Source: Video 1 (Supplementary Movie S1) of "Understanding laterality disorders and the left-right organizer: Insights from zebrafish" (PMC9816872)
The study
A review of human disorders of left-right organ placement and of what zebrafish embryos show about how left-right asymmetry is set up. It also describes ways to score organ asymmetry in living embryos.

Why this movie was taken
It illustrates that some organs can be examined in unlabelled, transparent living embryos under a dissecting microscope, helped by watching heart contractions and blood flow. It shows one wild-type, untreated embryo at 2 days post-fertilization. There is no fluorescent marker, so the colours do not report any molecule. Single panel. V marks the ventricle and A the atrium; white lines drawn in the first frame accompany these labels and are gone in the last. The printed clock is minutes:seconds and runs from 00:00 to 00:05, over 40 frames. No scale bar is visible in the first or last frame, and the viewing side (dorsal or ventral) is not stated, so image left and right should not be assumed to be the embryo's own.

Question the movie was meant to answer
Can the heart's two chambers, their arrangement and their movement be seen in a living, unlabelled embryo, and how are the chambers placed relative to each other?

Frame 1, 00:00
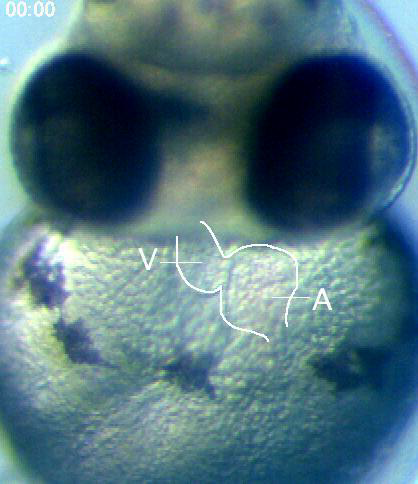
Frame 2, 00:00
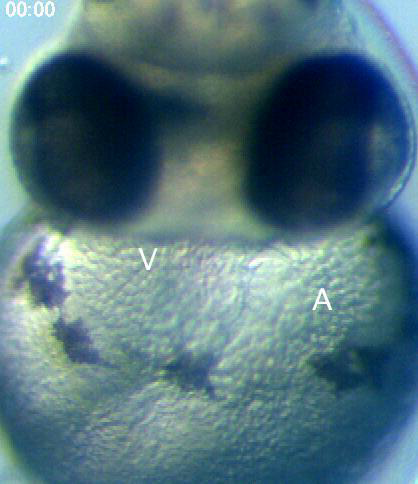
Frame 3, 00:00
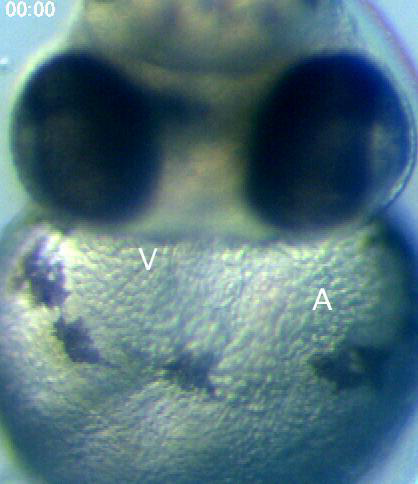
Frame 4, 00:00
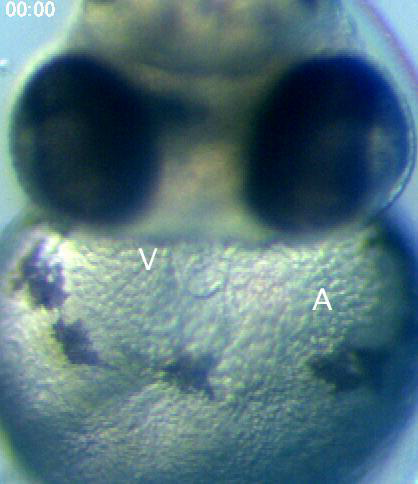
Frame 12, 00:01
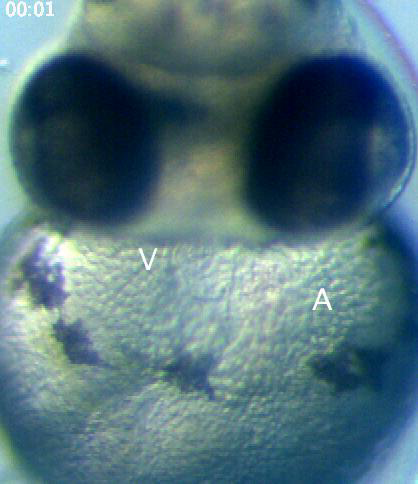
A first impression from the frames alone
The slow movie holds a finely sampled heartbeat: sorting frames by beat phase gives a smooth cycle. Seen: frames 17 apart look nearly alike (2, 19 and 36; 4, 21 and 38; 15 and 32). If 17 frames span six beats, they sample 17 phases about 0.025 s apart. The sorted order is 2, 5, 8, 11, 14, 17, 3, 6, 9, 12, 15, 18, 4, 7, 10 (or its repeat, 27), 13, 16. In this order the atrium goes from pale with a glint, through tint appearing toward the yolk, to fully tinted, then smeared and emptying. The presumed ventricular contour retreats from the atrium step by step. Such smoothness needs a regular pacemaker and nearly one-to-one conduction to the ventricle. So a roughly 7 frames per second clip may hold far more timing information than its frame rate suggests. Inference: the forward order assumes about 2.4 beats per second. A heart faster than four per second would reverse it, which is unlikely at 2 days.

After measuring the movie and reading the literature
Slow clip hides a finely sampled fish heartbeat
Although this clip of one two-day zebrafish heart has fewer than three pictures per beat, the beat is so regular that sorting the pictures by phase rebuilds one smooth heartbeat, with colour (probably blood) peaking first on the yolk side of the atrium and last in the ventricle; the sorting trick itself is well known.

First, the limits. This is one normal embryo, one movie and about 14 beats. The decisive check, high-speed imaging of the same embryo, cannot be done here. A control on the cilia movie was mixed, and a colour-free texture measure did not reproduce the wave described below.

The heart beats about 140-148 times a minute and is photographed 2.8 times per beat. The first reader proposed that the frames nevertheless sample one heartbeat finely. The pixels bear this out. Heart frames 17 and 34 apart resemble each other (correlations 0.53 and 0.60), and yolk, head and background frames do not. A cycle of 0.3521 per frame, almost six beats in 17 frames, explains 47% of heart variance against 20% at the shuffled 99th percentile. Left out in turn, 39 of 39 frames fall within 0.1 cycle of a constant rhythm, and embeddings that know nothing of frequency form one ring. The proposed 17-frame order is close to the shortest tour found, apart from three frames.

Sampling alone cannot separate a 2.3-2.5 Hz heart from a 4.3-4.5 Hz heart running backwards. The reader chose by physiology. Colour offers an internal test: in sorted order the reddish tint peaks progressively later through six of six atrial bands from yolk to ventricle, and a third of a cycle later in the ventricle. Both halves of the movie agree. Run backwards, the wave would travel against normal blood passage. That the tint is blood is inferred. The steepest loss of tint is less orderly than its mean phase, so I do not claim a measured contraction wave. The rate matches the published 137±8 beats per minute at 48 hpf. A 9 Hz heart is excluded only by physiology.

The rhythm claims hold with limits. Phase scatter matches simulated beat-interval variation of 1-2%, probably under 3%. Atrium and ventricle share one frequency; 2:1 block and strong alternation would have been seen, alternation of 20% or less would not. Pacemaker and conduction themselves were not observed. Whole-image flicker has other frequencies.

The source paper uses the movie to show looping and I found no timing in it, nor in Figures 1-3 or Table S1. Sorting free-running frames by phase to raise effective frame rate is established as retrospective gating and temporal super-resolution. Steady, coordinated beating at 2 dpf is ordinary biology. What remains is a modest reminder: a casual clip can hold recoverable timing when rhythm is steady and the camera is not locked to it.

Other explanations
1) 4.28-4.53 Hz heart, reversed order (about 2%): fits frequency equally, and atrium-ventricle anticorrelation (-0.87) alone cannot reject it because exchange looks alike in both directions; it is rejected by the yolk-to-ventricle gradient and by published rates. 2) 8.9-9.5 Hz, same forward order (under 1%): not separable by order or by gradient; rejected only on physiology. 3) Flicker, vibration or compression (under 1%): a weak whole-image rhythm exists in background, head and yolk at 0.394-0.396, and global brightness peaks at 0.315; neither is 0.352. 4) Repeated or looped frames (under 1%): frames 17 apart differ in fine texture and phase slips slightly from 6/17. 5) Chance or over-fitting (under 1%): shuffles and leave-one-out. 6) 2:1 block or strong alternans (under 2%): excluded by half-rate test; mild alternans remains open.

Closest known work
Nearest, PMC4263077 (opened): review of optical gating. Free-running frames are reordered by phase into one high-time-resolution heartbeat, and string-length minimisation with phase wrapping is said to increase effective frame rate (citing Happel 2011). Same principle; there acquisition was deliberate and mostly 50-120 frames/s. PMC6340645 (opened): mouse heart ultrasound, single cycle rebuilt from low-rate multi-beat video; phase estimation begins to break down beyond 5 frames per beat, against 2.8 here, but here a constant rate is assumed. PMC2664803 (opened): zebrafish rate and regularity from ordinary video, 125 beats/min at 52 hpf; no phase sorting. PMC13262856 (opened): 137±8 beats/min at 48 hpf; rate only. Happel 2011, PMC3189258: could not be opened. Left as new: only this instance, in an archived label-free clip below 3 frames per beat, with direction read from colour.

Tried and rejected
Cilia-movie control: thinning by 8 recovered the predicted alias 0.151; thinning by 5 did not (predicted 0.28, found 0.124); by 7 predicted 0.007, found 0.025; the patch was weakly periodic, so not relied on. Texture (colour-free) phases along the atrium were disordered: 0.536, 0.384, 0.339, 0.438, 0.535, 0.095. Rise-time lag was undetermined (-0.42 to 0.33 cycle), and the steepest fall is not monotonic along the atrium: lower 0.796, middle 0.888, upper 0.877; so a clean emptying wave is not claimed. My earlier argument that simultaneous exchange proves direction is withdrawn, because it is nearly symmetric in time. Unsupervised ordering swaps frames 4, 15, 18.

